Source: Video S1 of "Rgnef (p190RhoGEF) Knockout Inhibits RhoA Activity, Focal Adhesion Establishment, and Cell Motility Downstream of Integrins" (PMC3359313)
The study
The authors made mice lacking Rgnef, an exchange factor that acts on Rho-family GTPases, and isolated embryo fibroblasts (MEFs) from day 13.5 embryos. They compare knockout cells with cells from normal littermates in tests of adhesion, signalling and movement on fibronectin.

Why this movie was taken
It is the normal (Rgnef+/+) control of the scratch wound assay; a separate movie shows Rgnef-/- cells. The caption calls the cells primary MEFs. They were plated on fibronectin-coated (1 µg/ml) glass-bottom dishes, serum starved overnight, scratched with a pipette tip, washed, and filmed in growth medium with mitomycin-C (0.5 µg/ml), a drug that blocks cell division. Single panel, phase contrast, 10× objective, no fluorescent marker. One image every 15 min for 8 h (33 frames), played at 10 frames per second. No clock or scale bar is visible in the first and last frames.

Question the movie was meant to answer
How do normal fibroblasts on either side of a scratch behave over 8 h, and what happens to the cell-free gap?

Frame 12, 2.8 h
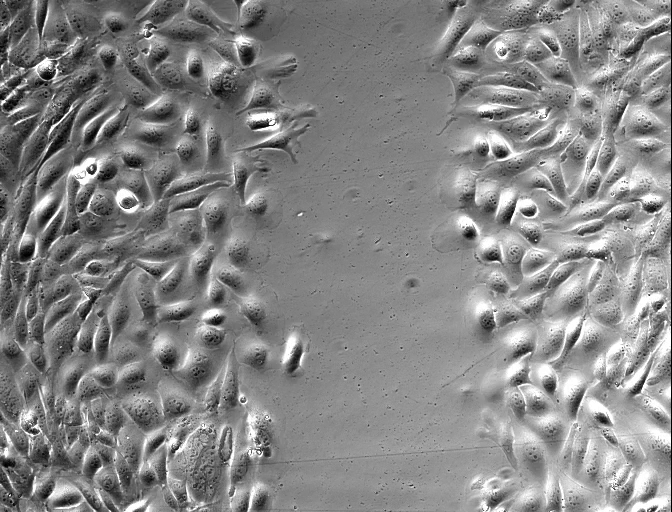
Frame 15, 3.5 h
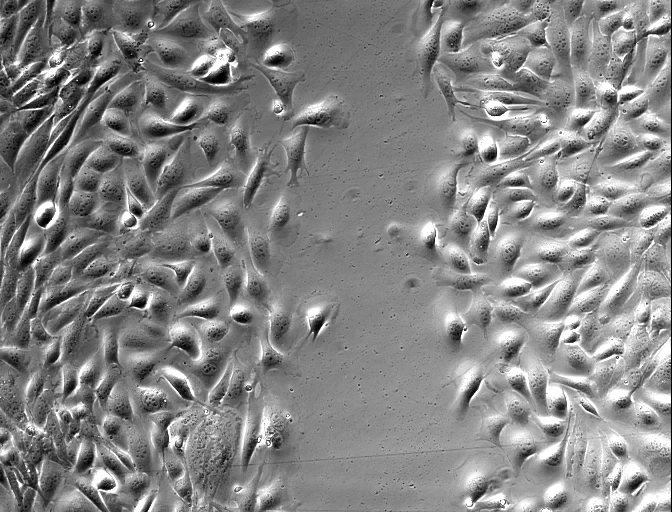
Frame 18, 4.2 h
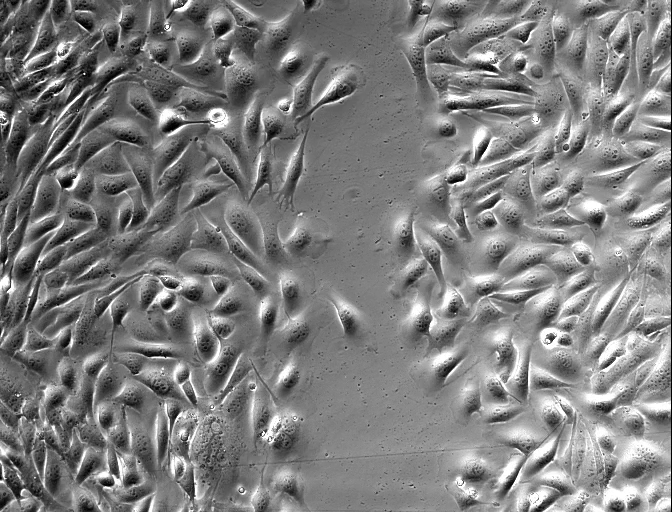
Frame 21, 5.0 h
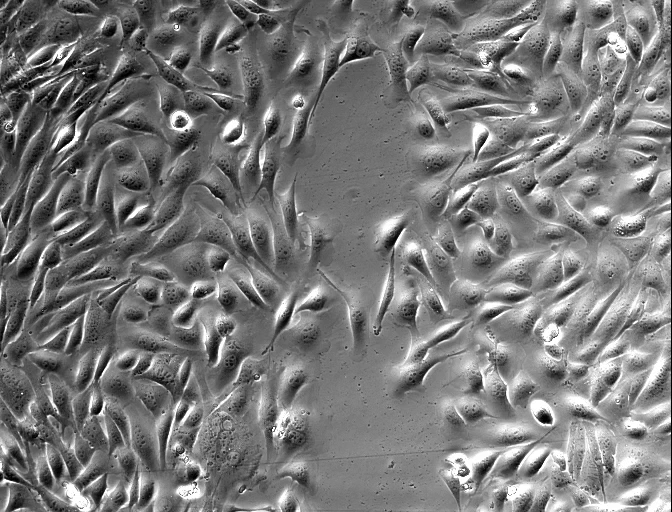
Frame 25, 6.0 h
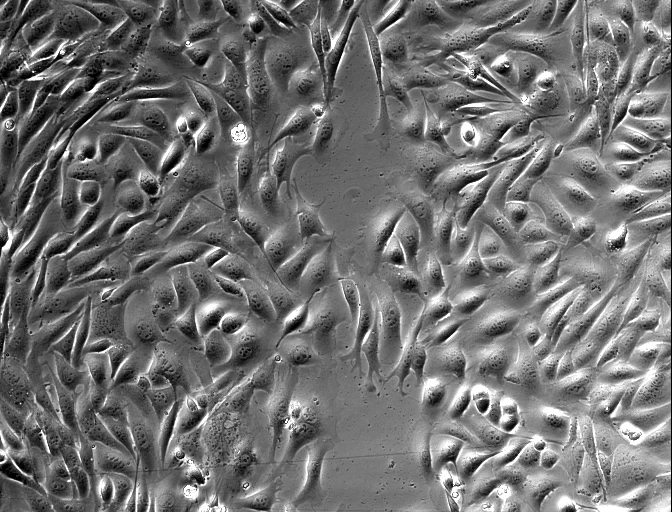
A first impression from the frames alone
A cell rounds and blebs for about an hour, then spreads back into a spindle. Seen: a cell with processes retracts, becomes round and bubbly at 4.0 h, stays so to 5.0 h, and is elongated by 5.2-5.5 h without a clear split. Established: strong blebbing can accompany apoptosis, mitosis or high contractility. Inference: recovery argues against completed apoptosis. Mitotic slippage, failed cytokinesis after DNA crosslinking, reversible RhoA-driven contraction, or recovery from the brink of apoptosis remain possible. Overlap with the small neighbours makes identity moderately certain.

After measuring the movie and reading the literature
One cell rounds an hour, fate uncertain
Beside two newborn daughter cells, one fibroblast pulls in and stays round and bright for about an hour, but images 15 minutes apart cannot show whether it then flattened again as one cell, divided out of sight, or was confused with its neighbours.

The respreading half of this finding could not be established, and it concerns one cell in one movie. In the lower right sheet a broad, flat fibroblast lies beside a cell that divides between frames 13 and 15. At frame 16 the flat cell pulls in, leaving thin processes. It is round and phase-bright from frame 17 to frame 21, 4.0 to 5.0 h. Saturation around it falls to 1% by frame 23. Drift is small and no frames repeat. That much is seen.

Whether the same cell then becomes one spindle is not. At frames 20-21 the round cell and the two newborn daughters lie within about 20 px, and a small flat cell appears at the upper left. Shortest-distance linking makes the round cell the flat one and a daughter the bright body; brightness says the opposite; a third option is that the flat cell was there already. At frame 22 there is one spindle. By frame 24 its territory holds a small cell and a separate dark strip, which fades by frame 27. A hidden division is not excluded, and neither is none.

Context favours mitosis. Despite the mitomycin-C in the medium, I recognised 13 divisions among selected bodies, 7 here and 6 in the knockout movie, and a bubbly bright stage is common at the split. A long rounding would count against an ordinary division, but when measured it is only at the long end: 4 frames against 0-4, median 2, and at a looser cut two divisions match or exceed it. Slow mitosis, failed mitosis, and non-mitotic contraction all remain. Apoptotic recovery is the least needed: the one fragmenting body compared does not recover, and no caspase signal exists. Bleb dynamics cannot be followed at 15 min in a clipped 20-25 px cell.

The knockout movie gave no clear round-and-respread case; one cell stayed round and shrank. This says nothing about genotype.

The paper uses both movies only for closure between 0 and 8 h; Figure 7 and Figure S2 show other experiments. Bleb-like folds on rounded cells, failed cytokinesis and recovery after apoptotic blebbing are all described, so nothing is left as new. I judge a masked, perhaps slow, mitosis most likely at about 55%. A nuclear marker with images every 1-2 min would decide it.

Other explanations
1. Reversible non-mitotic contraction and respreading (about 17%). For: one spindle at frame 22; retraction begins beside two newborn cells. Against: identity through frames 20-21 unproven; no marker.
2. Identity swap or overlap: R flattens as L while D1 becomes, or merges in projection with, the bright frame-21 body (about 15%). For: shortest linking distances; D1 compact and bright-edged at frames 19-20. Against: small D1 would have to look as large and bright as R within 15 min.
3. Mitotic slippage or failed cytokinesis (about 10%). For: rounding at the long end; drug-treated cells. Against: no nuclear count; a split is not excluded; duration overlaps some complete divisions.
4. Recovery from early apoptosis (about 3%). For: recovery after blebbing is known. Against: no caspase or membrane marker. The one clearly fragmenting body compared, (237,136), stays bright from frame 25 to at least 31 and does not recover.

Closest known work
Nearest for the first reader's apoptosis reading: PMC5655817 (opened in excerpts). Cells given apoptotic toxins shrink, bleb and activate caspase 3, and recover after washout; NIH 3T3 fibroblasts are mentioned. Same: bleb-like rounding then normal shape. Differs: caspase evidence and removal of a toxin, neither present here.
Nearest for failed or delayed division: PMC2928297 (opened in excerpts). Laser damage to chromosome tips in anaphase gives no furrow, delay or furrow regression in PtK2 cells. Same: DNA damage and a delayed or failed split. Differs: targeted laser, other cells, resolved chromosomes.
PMC4807848 (opened in excerpts): cells that round quickly store surplus surface in bleb-like protrusions. Same: bubbly round cell. Differs: CHO cells; mechanics, not fate.
PMC3763371, PMC7614879 (not opened; abstracts): mitotic rounding and respreading. PMC13672370 (not opened; abstract): mitotic slippage. PMC3841192 (opened in excerpts): no useful match.
Left as new: nothing established; at most one unresolved cell.

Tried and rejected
My first draft said other divisions stay bright for only 1-2 images; measuring it gave an overlapping range, so that contrast was cut back. Automatic detection misses frame 19 of the target and most frames of known divisions and picks up debris, so no rates are claimed. Nearest-neighbour linking and reslices along the spindle axis did not settle identity. Drift and splicing were rejected as causes; clipping affects texture, not the rounding. Possible repeats rejected: (468,137) rounds by frame 23 and is still raised at 33; Video S2 (560,449) is round from frame 20 and shrinks rather than respreads; (180,120) is ambiguous.

